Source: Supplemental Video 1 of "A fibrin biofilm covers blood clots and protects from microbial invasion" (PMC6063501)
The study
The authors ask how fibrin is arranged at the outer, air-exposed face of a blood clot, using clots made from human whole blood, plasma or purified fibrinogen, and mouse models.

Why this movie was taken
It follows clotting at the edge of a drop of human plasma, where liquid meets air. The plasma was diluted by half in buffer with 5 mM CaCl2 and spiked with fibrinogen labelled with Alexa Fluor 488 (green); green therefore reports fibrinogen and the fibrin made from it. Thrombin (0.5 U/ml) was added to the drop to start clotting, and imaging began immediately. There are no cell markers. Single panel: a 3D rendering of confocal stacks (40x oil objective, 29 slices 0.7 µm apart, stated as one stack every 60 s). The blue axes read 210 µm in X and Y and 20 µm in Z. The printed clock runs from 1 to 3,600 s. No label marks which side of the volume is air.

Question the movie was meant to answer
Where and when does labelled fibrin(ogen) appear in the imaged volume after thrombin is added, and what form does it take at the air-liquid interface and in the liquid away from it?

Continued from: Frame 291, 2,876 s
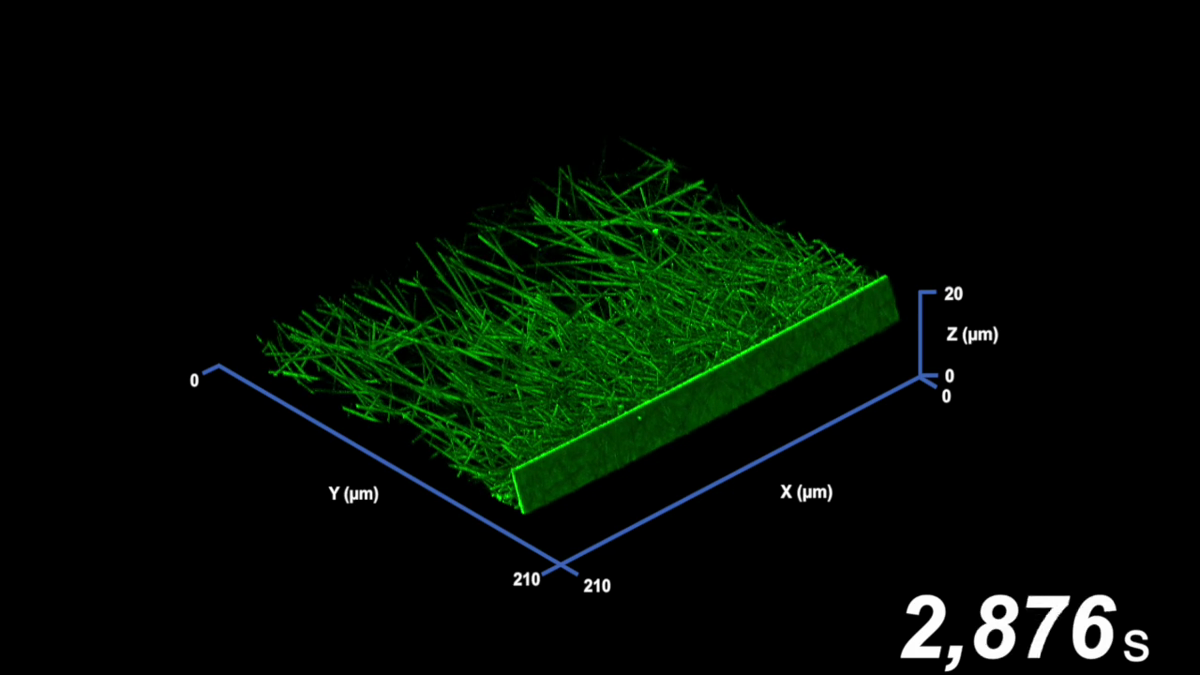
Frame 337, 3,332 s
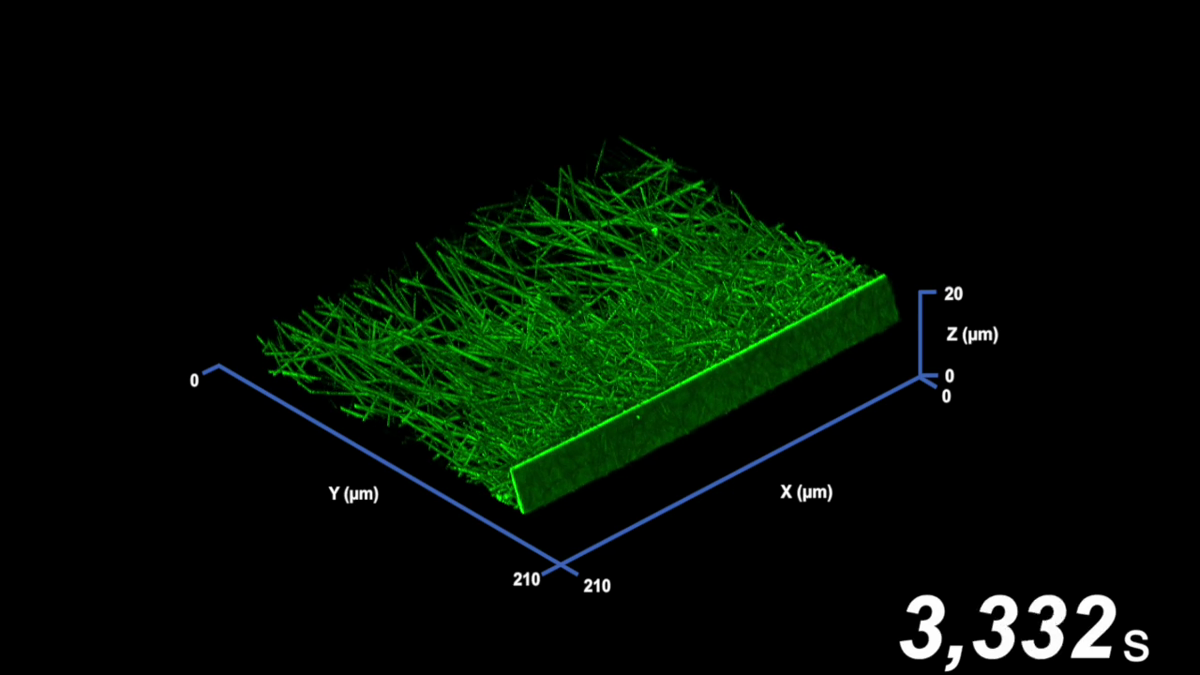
The clot is still maturing by adding fibrin to a mesh that is largely fixed, although each update now adds somewhat less than before. Over these 456 s the interior fills gradually: the zone behind the film becomes a dense mat of short, crossing strands, fibres between the star and fork brighten, and a new strand stands at the deepest margin by about 3,104 s. The main deep fibres hold their places, so monomers and protofibrils are probably being added to fixed strands. Slower gain could mean that soluble protein is running down, though crowded strands also overlap and hide new signal.

The mesh keeps a gradient, crowded near the film and composed of longer, sparser fibres deeper in, where dark gaps narrow but remain. More nucleation near the edge, where protein may be concentrated, could explain this, as could that zone's head start.

The edge is slowly changing shape. The film's upper rim leans inward by about a micrometre while its base stays put. A speck on the film moves with the rim, and fibres in the zone behind the film shift slightly while the deepest ones hardly move. The gel may be settling or losing water near the air. In other work, platelets provide the force for clot retraction [PMC7998474], but a similar lean occurs in the companion movie of purified fibrinogen, so platelets are not needed for it. The film stays continuous, with no sign of dissolving.

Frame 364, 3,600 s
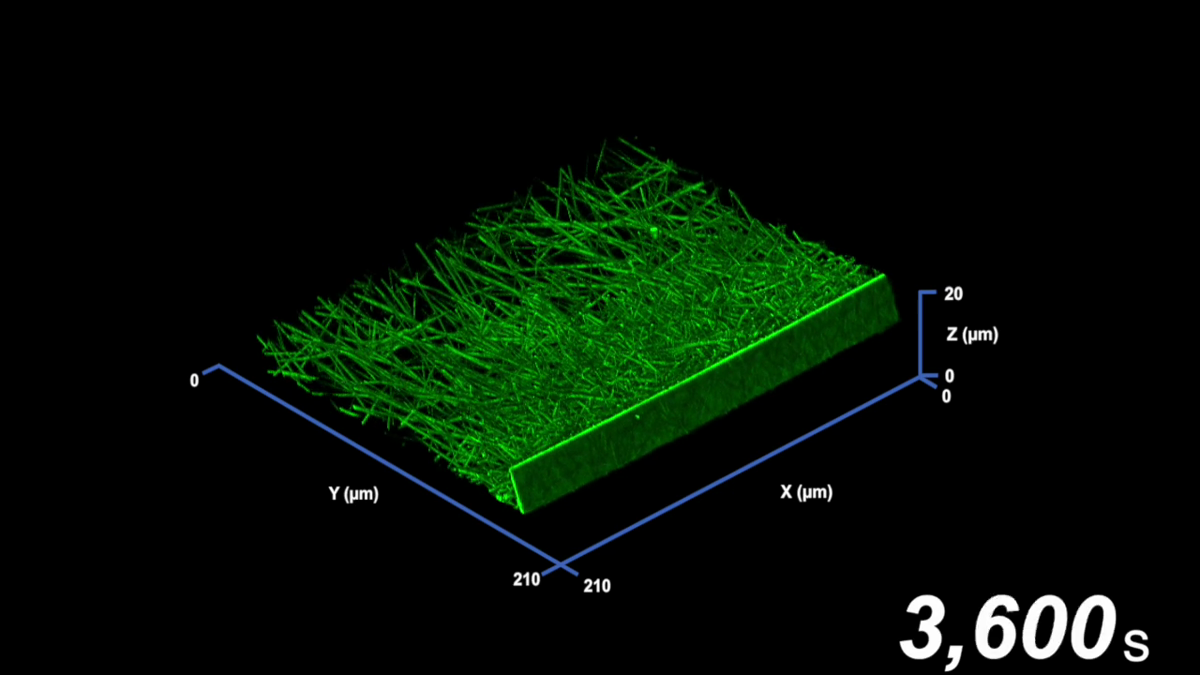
The clot ends the hour still adding a little fibrin to its mesh, at well under half the earlier pace, with its two forms intact: a continuous film at the drop's edge and a porous fibre network behind it. Over these 268 s, the mat next to the film becomes somewhat denser and spreads toward mid-drop, while the long deep fibres and the clump beyond mid-drop hold their places. Residual monomers and protofibrils are probably filling pores between anchored strands. The slowdown suggests that soluble protein is running low, though overlap in the crowded rendering could hide further gain, and some of the gain could be existing fibres becoming bright enough to see.

The film stays thin and continuous, with dark gaps persisting only in the network, but its outer face is mottled with fine branching streaks and its rim has leaned inward a little more over a fixed base. Early adsorption at the air boundary probably set up the difference between the two forms by concentrating fibrin(ogen) into a sheet before the liquid gelled. Whether the sheet is a sealed barrier cannot be judged here, since pores below the resolution limit would be invisible.

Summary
Thrombin converts soluble fibrinogen into fibrin monomers, which from other work assemble into protofibrils and bundle into fibres. In this drop, that chemistry produces two structures. At 1 s only scattered puncta and one very faint streak show. A faint band marks the probable air-facing edge by 70 s, spans it by 139 s and brightens into a sheet while the edge itself moves outward, probably because adsorption concentrates fibrin(ogen) there. The sheet becomes grainy by 913 s and streaked by 992 s, then looks nearly continuous and reaches full brightness by about 1,320–1,389 s. The faint haze in the liquid, which had strengthened until about 830–900 s, thins as the sheet gains, consistent with dispersed protein being drawn down.

Distinct interior fibres appear from about 1,180 s and are first commonest in mid-drop. Shifting clumps show that the liquid still moved, while fixed crossings form by 1,567–1,686 s. From then the mesh is densest beside the film and fills in deeper around fixed hubs; clumps in deep gaps still changed at 2,281 s, but the deep fibres were held by about 2,360–2,568 s. The mesh then gains strands steadily until about 3,000 s and more slowly to 3,600 s, probably from residual monomers and protofibrils, leaving narrowing pores behind a continuous film.

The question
The movie answers this clearly for visible timing and form, but only partly for mechanism. Labelled fibrin(ogen) builds up first as a continuous sheet at one boundary (70–457 s), well before separate fibres appear in the liquid (about 1,180 s). The 1,567 s frame shows both forms together; 2,132 and 2,648 s show the network filling, and 3,600 s shows film and porous mesh coexisting.

Four limits remain. The air side is inferred from the dark, empty side. The label cannot separate adsorbed fibrinogen from fibrin, so when the sheet first polymerised is unknown; companion movies of fibrinogen gathering at a surface show an even sheet with purified protein but mainly clumps in plasma. A new stack is displayed only about every 72 s, which sets the timing error. Resolution cannot show whether the film is pore-free.

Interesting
1. The mesh is graded: short, crowded strands lie near the film and longer, sparser ones deeper (2,648, 3,600 s), although the first fibres were commonest in mid-drop. More nucleation near the edge once the film is built is a possible cause. I am confident of the final pattern, less so of the early one because the film hides low-lying fibres behind it, and unsure of the cause. Vary thrombin, and compare humidified or oil-covered drops.

2. The edge first advances, by roughly 25–30 µm at its base between 139 s and about 1,700 s if read along Y, and then leans back. Its upper rim shifts inward by about 4 µm from about 1,700 s to the end (about 2 µm of it after 2,648 s) while its base stays put. Fibres in the zone behind the film also shift slightly, while the deepest hardly move. The lean recurs with purified fibrinogen, so it does not need platelets; evaporation from a drop with a pinned edge, or settling of the gel, could cause it. I am confident of the lean, not of its cause. Track raw stacks with fiducial beads, with and without humidity.

3. The film's outer face dims by about 30% after about 1,390 s and becomes mottled with branching streaks, while its rim and the interior brighten. The purified-fibrinogen film also dims late. Bleaching, film compaction or altered rendering could explain this; I have low confidence that it is biological. Measure raw intensity at several laser doses and film thickness by electron microscopy.

